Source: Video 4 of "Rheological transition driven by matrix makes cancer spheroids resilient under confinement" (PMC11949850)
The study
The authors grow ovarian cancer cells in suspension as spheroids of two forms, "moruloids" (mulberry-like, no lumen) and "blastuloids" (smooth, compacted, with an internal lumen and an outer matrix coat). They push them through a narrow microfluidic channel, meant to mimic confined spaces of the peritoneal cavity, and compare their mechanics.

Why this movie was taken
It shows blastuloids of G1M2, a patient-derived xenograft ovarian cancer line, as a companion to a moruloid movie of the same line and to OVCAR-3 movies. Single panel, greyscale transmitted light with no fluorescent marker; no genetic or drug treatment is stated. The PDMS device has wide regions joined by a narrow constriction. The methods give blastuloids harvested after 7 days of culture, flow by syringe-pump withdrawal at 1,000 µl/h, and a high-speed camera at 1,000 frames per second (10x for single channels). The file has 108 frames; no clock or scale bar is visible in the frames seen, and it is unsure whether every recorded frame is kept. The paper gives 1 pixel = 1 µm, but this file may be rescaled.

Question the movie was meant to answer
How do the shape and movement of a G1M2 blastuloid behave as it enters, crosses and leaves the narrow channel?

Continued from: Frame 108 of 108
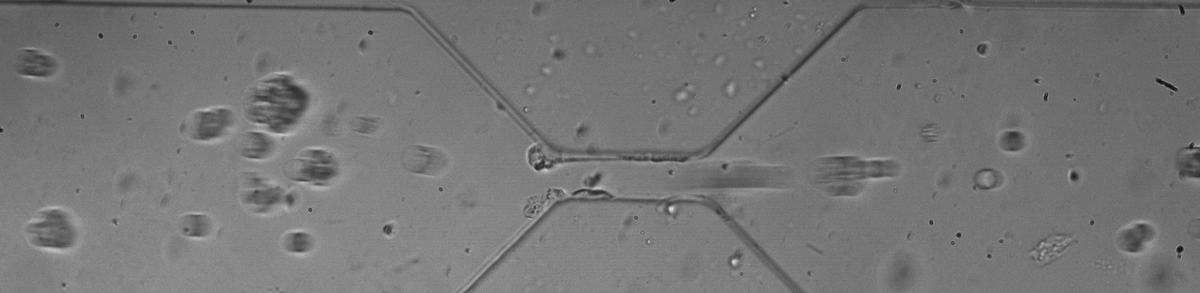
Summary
Ovarian cancer blastuloids are held together by cell-cell adhesions and a matrix coat. Here suction flow carries them through a constriction as passive bodies. If every frame was kept at 1,000 per second, the movie lasts about 0.1 s, too short for gene expression or substantial active remodelling. Small bodies pass freely (frames 8-11, the throat in about two frames). Clusters about as broad as the gap cross without lodging within a few frames (25, 39 and 86). Those at 25 and 86 keep their breadth; the one at 39 comes out about 15% narrower with its lobes rearranged. The key event is a lobed cluster about 1.4 times as broad as the gap. It approaches in frames 67-86, is squeezed from about frame 88 to 93, and emerges as a coherent body by frame 95. It regains close to its approach breadth within about three frames and stays rounded to frame 108. Elastic recoil of junctions, cell cortex and coat is probable. Several groups separate in converging or widening flow, probably because their members were only loosely associated.

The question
The movie answers this partly. A G1M2 blastuloid speeds up as the channel narrows, crosses in a few frames without lodging, then slows and rounds up beyond the exit. The strongest evidence is one oversized cluster: approach at frames 67-86, compression at about 88-93, exit and recovery at 94-98. It shows no visible breakup. Three bodies entered together and three left, with matching breadths, so a shed lobe is not needed, although blur cannot exclude one. Gap-sized clusters (frames 25, 39 and 86) support passage without breakup but are barely squeezed. Motion blur hides shape inside the throat and mimics elongation, so strain and recovery time cannot be measured reliably. No lumen collapse was resolved. This movie alone cannot compare blastuloids with moruloids; in the companion movie a G1M2 moruloid stays at the mouth of the same channel for about 40 recorded frames before passing, but it is larger, so size and form are not separated.

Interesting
1. The oversized blastuloid briefly plugs much of the channel. Clusters in both chambers slowed by nearly half within two frames as it met the mouth (87-89) and regained speed as it left (92-94), whereas a gap-sized cluster at frames 97-100 went with a slowing of only about a tenth. In the companion movie both chambers likewise crawl while the moruloid fills the throat and surge on its release. I am fairly confident, though pump fluctuation is not fully excluded. Tracer beads and pressure recordings across many passages would test it.

2. Clusters vary in appearance: some are pale with sharp rims, while the oversized one is dark and lobed. In earlier work most G1M2 spheroids were compacted and hollow, and mature ones have a coat that masks the furrows between cells [PMC8358442], so the lobed one may be less mature. They may differ in lumen or compaction, and so in stiffness. My confidence is low, because focus and blur alter both looks. Confocal imaging of nuclei, actin and laminin before sorting by size and flowing the clusters would test it.

3. Cellular material at the exit stays attached throughout but is not rigid. The oversized blastuloid pushes the knob at the exit corner out of shape at frames 92-95, and it springs back over roughly the next eight frames. It may be attached cells or matrix that add friction. I am confident of the displacement and return, but unsure of its identity. Staining for matrix and live cells, then comparing transit in clean, passivated channels, would test it.

